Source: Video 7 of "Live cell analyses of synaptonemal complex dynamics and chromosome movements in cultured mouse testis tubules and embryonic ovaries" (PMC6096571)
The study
The authors made transgenic mice expressing fluorescently tagged SYCP3, a component of the axial/lateral elements of the synaptonemal complex (the protein structure that joins homologous chromosomes in meiosis). They film meiotic cells inside cultured pieces of seminiferous tubule or embryonic ovary, to follow chromosomes and nuclei in their tissue context.

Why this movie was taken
It is one of several recordings in which a single chromosome pair (bivalent) could be followed in a diplotene spermatocyte. The male is Sycp3+/− and carries CSYCP, SYCP3 with mCherry at its N-terminus. The mCherry signal is shown in grey and marks the chromosome axes. The green arrowhead marks the part of the bivalent being followed. Single panel, one confocal plane, one frame every 30 s for 4 min 30 s (10 frames); the clock is printed at top left. Tubules were kept at 33 °C. No scale bar is given in the movie.

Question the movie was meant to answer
How does the arrangement of the two axes of the marked bivalent change over time, if at all, where along its length, and how steadily?

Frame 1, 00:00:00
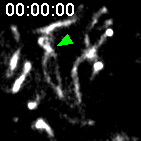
This spermatocyte is in diplotene, when homologous chromosomes that were zipped together in pachytene come apart. Each homolog is organised along an axis containing SYCP3, tagged here with mCherry. In pachytene, transverse filaments, chiefly SYCP1, hold the two axes about 100 nm apart, too close to resolve here, so a synapsed stretch reads as one thick line. As the central region disassembles, the axes separate into two thinner lines, while crossovers, with sister cohesion, keep the homologs linked. Fixed spreads show such stages only as snapshots; this movie asks whether the two axes keep changing their arrangement over minutes.

The marked bivalent is already partly desynapsed. Beside the arrowhead its axes run together as one bright segment, whose tip opens into a tiny ring; on the other side they part into two fainter strands enclosing an elongated gap, then converge again. That far end is probably not the chromosome's end: the paper's Video 8, apparently this same nucleus at a slightly different depth, shows a thick axis continuing from it. The joined stretches could be residual synaptonemal complex, crossover sites, or axes merely overlapping; SYCP3 alone cannot distinguish these. Other axes also fork or remain thick, so separation is probably uneven among bivalents. The very bright round spots are probably centromeric ends, where mouse spermatocytes keep SYCP1 and SYCP3 between paired centromeres as the arms desynapse (PMC3386160); axes seen end-on could add to them.

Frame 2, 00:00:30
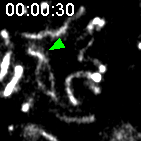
The marked bivalent moves and bends within 30 s but keeps its basic arrangement: a joined segment beside the arrowhead, two separated axes, then convergence at the far end. The gap has neither zipped shut nor clearly lengthened, so there is no sign yet of further desynapsis. Its slight widening midway could come from tilting of the bivalent. The joined segment now lies at a shallower angle, and the small loop at its tip is no longer visible; either the ends came together or they left the focal plane.

Several axes on this side of the nucleus shift the same way, suggesting whole-nucleus or tissue movement. The neighbouring long axis, however, appears to bend into a hook, so chromosomes probably also move individually. In earlier prophase, cytoskeletal forces act on telomeres through the SUN–KASH bridge; whether they act here is unknown. Brightness changes in the axes more likely reflect focus than rapid SYCP3 loss.

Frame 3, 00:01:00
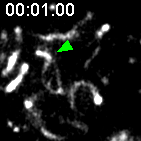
The marked bivalent keeps its arrangement for another 30 s: joined beside the arrowhead, open in the middle, joined again at the far end. The open stretch is about as long as before, so the axes show no clear progressive unzipping or re-pairing. They do change shape: the far end of the gap is now rounder, with one axis curving across to meet the other at a compact bright spot. Separated axes are probably flexible and bow while a crossover or remaining synapsed site holds them together, though a tilt could look similar. The joined segment is brighter and smoother, more likely from better focus or closer alignment than from SYCP3 loading within 30 s.

Most nearby axes shift together again, but the hooked neighbour's bright end swings much farther and in a different direction, turning the hook into an arch. This strengthens the case for individual chromosome movement on top of shared drift; what drives it remains unknown.

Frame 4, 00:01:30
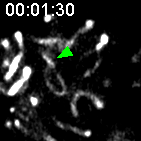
The marked bivalent again pivots and flexes without opening or closing decisively. Its joined segment swings to a steeper angle and straightens, bringing it more in line with the open region, where the two axes still bow apart. The segment is also fainter and more beaded. That could be the first loosening of a synapsed stretch, but its axes do not resolve into two along its length, its SYCP3 signal still roughly equals that of both separated axes together, and several other chromosome ends have brightened at once, so a change in focal depth is the simpler reading.

At the far end, the compact spot is gone and the axes meet in a smooth U-turn. This need not mean that a joined site was lost: the paper's Video 8, apparently this nucleus at another depth, shows a thick axis lying beside this point, so the axes probably converge into a second joined segment that leaves this plane.

The hooked neighbour stays arched, its bright end moving much less than before, so chromosome movement appears uneven over time. Spots near the lower nuclear edge shift opposite to most axes, arguing against simple tissue drift; nuclear rotation or deformation, or independent chromosome motion, could contribute.

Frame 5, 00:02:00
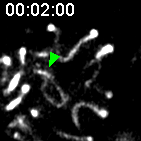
The marked bivalent bends at its fork, where the joined segment meets the separated axes. The joined segment swings back to a shallower angle, reversing its previous swing, while the open loop keeps nearly the same orientation. Whole-nucleus rotation alone would not do this, so the bivalent is probably flexing, perhaps because two separated axes bend differently from a joined stretch.

Both thin axes can now be followed from the fork almost all the way around the loop. The joined segment is about as long as before and bright again, so its earlier fading was probably focus rather than loosening. The far end is more angular but still closed, with no clear unzipping or re-pairing.

Most chromosomes shift the same way, those near the upper left edge farthest, suggesting nuclear movement with some rotation or deformation. The arched neighbour largely keeps its shape. A bivalent across the nucleus now shows two strands diverging from its bright end, probably newly in focus, consistent with uneven desynapsis.

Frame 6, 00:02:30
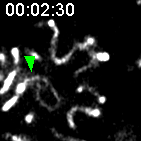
The marked bivalent flexes further at its fork, and its two axes now look more widely separated there. The joined segment keeps swinging past level, so it arches over into the open loop instead of running straight into it. The inner and outer axes leave this arch at separate points, whereas before they converged to a narrow V. This could be slight desynapsis at the fork, but bending or tilting could also spread the axes, and the segment is fainter and beaded as it was at 1:30, when the change reversed. The far end stays closed.

The segment's free end now meets a neighbour's bright spot; this may be only overlap, since that spot already adjoined the rod below.

Most chromosomes shift together, but the two bright ends across the nucleus draw nearer each other while another moves away, so motion is not purely rigid. The long axis now connects two bright ends in one deep bend, probably because more of one bivalent has entered focus.

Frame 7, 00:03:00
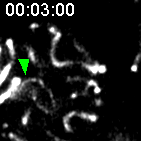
The marked bivalent's inner axis no longer clearly meets the formerly joined segment, a hint of opening there but not a secure one. Under the arrowhead an arch runs into the outer side of the loop, while the inner axis ends in a faint, diffuse stretch beneath. This could be desynapsis spreading past the fork. However, the arch carries roughly twice the SYCP3 signal of the loop's outer axis, so it may still contain both axes, and the inner axis may simply have tilted out of focus; the far end has also faded, so its closure can't be judged.

The arch now curves down beside the neighbour's bright spot, and that spot merges with the rod below. The paper's Video 8, apparently this nucleus at another depth, shows a thick axis reaching from here under the arch, so the diffuse stretch is probably its blur and several chromosome ends are stacked here.

Chromosomes on the arrowhead's side move up, those opposite move down, and upper and lower ends shift in opposite directions: the nucleus is probably rotating, by about 5°. In other live mouse spermatocytes such rotation nearly stops by diplotene (PMC4263375), so this may be passive. Bright ends opposite the arrowhead move much farther than the lower hook, which keeps its shape, so deformation or independent motion probably adds to this.

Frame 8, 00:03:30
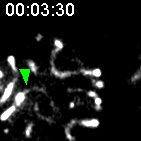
The marked bivalent shows no clearly joined segment for a second interval, but this does not yet mean it has desynapsed. An arch still runs under the arrowhead into the outer side of the loop, while the inner axis remains broken and faint before reaching it. The whole loop has dimmed, so loss of focus could hide the connection, and its far end is too faint to tell whether it is closed. The paper's Video 8, apparently this nucleus at another depth, shows a thick axis running under the arch toward the point where the inner axis becomes visible. The joined segment could therefore have moved out of this plane, or a second chromosome could lie there.

The bright spot beside the arch pinches apart from the rod below, and the arch runs into it. That thick axis also starts at this spot, so it is probably a chromosome end, or two stacked, rather than part of the rod; whether it is the marked bivalent's own is unclear.

Most chromosomes move down together, as an axis outside this nucleus also seems to, so tissue drift probably contributes. The arrowhead side moves farthest and the lower hook least, so some rotation or deformation remains. Two bright ends that were touching opposite the arrowhead separate, suggesting individual motion or tilt.

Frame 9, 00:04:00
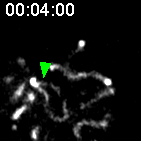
The marked bivalent's two strands now look separate almost to a bright end, which fits desynapsis spreading past the fork without proving it. The inner axis, faint at 3:30, runs in focus from the loop into a comma-shaped bright spot, so its break was probably loss of focus. Its stretch next to that spot, about as long as the earlier joined segment, carries roughly twice the SYCP3 signal of the inner axis farther along, so both homologs may still lie together there. The outer axis is now the interrupted one: a faint stub at the spot and disconnected fragments beyond. A change of depth clearly contributes.

The far end again reads as a closed U-turn. In the paper's Video 8, which now matches this view closely, the axes meet there and continue as a thick, apparently joined segment out of this plane, so the homologs probably remain together beyond the loop.

The comma-shaped spot moves with the loop, while another stays beside the rod; my single spot at 3:30 may have been two overlapping ends.

The whole nucleus shifts rightward, its top farthest; the rods on the arrowhead side stay level while the opposite end sinks, fitting drift plus a clockwise rotation of about 5°. The long axis now continues toward the arrowhead as well as faintly toward the upper bright end, so my single deep bend was probably a fork.

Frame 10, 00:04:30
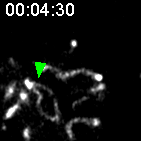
The marked bivalent's two strands now diverge close to its bright end, and the open stretch spans about a quarter more than at 1:00. The outer axis, only a stub and fragments at 4:00, can be followed over the arch and, after one short gap, down to the far end, so its breaks were probably mostly loss of focus. The inner axis stays distinct and bends into a kink, fitting flexible axes. Yet beside the bright end it still carries about twice the SYCP3 signal of the outer axis or of its own farther part. Both homologs may still be paired there, or another chromosome end may overlap, so full opening of the formerly joined segment is not secure. At both ends the strands converge, perhaps at crossovers, a paired centromere or residual synapsis.

Over the movie, little opened for two minutes; the arrangement near the fork then changed while focus was poor, and the loop re-emerged longer. This uneven, localised change fits desynapsis in progress, although a roll of the bivalent could have revealed axes previously stacked in depth.

Most chromosomes shift together, reversing the previous rightward movement, probably nuclear or tissue drift. The bivalent's bright end lags and approaches the neighbouring spot, suggesting some independent motion or tilt.

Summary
This diplotene spermatocyte is separating its homologs: as the synaptonemal complex's central region disassembles, SYCP3-bearing axes part while crossovers and sister cohesion keep the pair linked. At 0:00 the marked bivalent already has a joined segment, with a small ring at its tip, and a middle loop of two thin axes that converge at the far end. The ring is gone by 0:30. Until about 2:00 the bivalent pivots and flexes with little net opening. At 2:30 the axes spread at the fork; during 3:00–3:30 they are faint and interrupted. By 4:00–4:30 the loop is about a quarter longer and two strands diverge close to a bright end, but one of them is still twice as strong there, so part of the segment may remain joined. Meanwhile chromosomes drift together, with slight rotation or deformation, and some ends move individually.

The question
Partly answered. The arrangement changes mainly between the fork and the bright end, and unsteadily: a brief closure at the tip, a hold until about 2:00, then probable partial opening from 2:30 to 4:30. The middle stays open. The far end is closed whenever it is clear; Video 8, apparently the same nucleus at another depth, shows a thick, probably joined axis continuing from it, and other chromosome ends stacked near the fork. The authors describe desynapsis and resynapsis in sister recordings (Videos 6 and 9), so reversals are plausible. One plane, without a central-region marker, cannot separate desynapsis from rolling, overlap or focus.

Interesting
1. Bright, club-shaped ends recur while interstitial axes are thin. These are probably centromeric: in live diplotene spermatocytes bright SYCP3 ends sit on pericentromeric heterochromatin (PMC4263375), and paired centromeres retain SYCP1 (PMC3386160). Stacked axes could contribute. Fairly sure. Test with live centromere and telomere markers in z-stacks.

2. The bivalent bends at its fork: by 2:00 the joined segment swings while the loop keeps its orientation. Paired axes may be stiffer than separated ones, making the fork a hinge, and bending there might help or follow desynapsis. Bending is fairly likely; the mechanical link is a guess. Test with fast 3D tracking plus tagged SYCP1.

3. Chromosome ends move unevenly: the hooked neighbour's end swings far by 1:00, then slows. In other spermatocytes telomere movement slows in diplotene (0.083 against 0.13 µm/s in pachytene), rotation nearly stops and SUN1 leaves telomeres (PMC4263375), so weak residual SUN–KASH pulling is possible, but nuclear deformation or tilt could explain much. Low to moderate confidence. Test with nuclear-envelope and telomere markers, with cytoskeletal inhibitors.

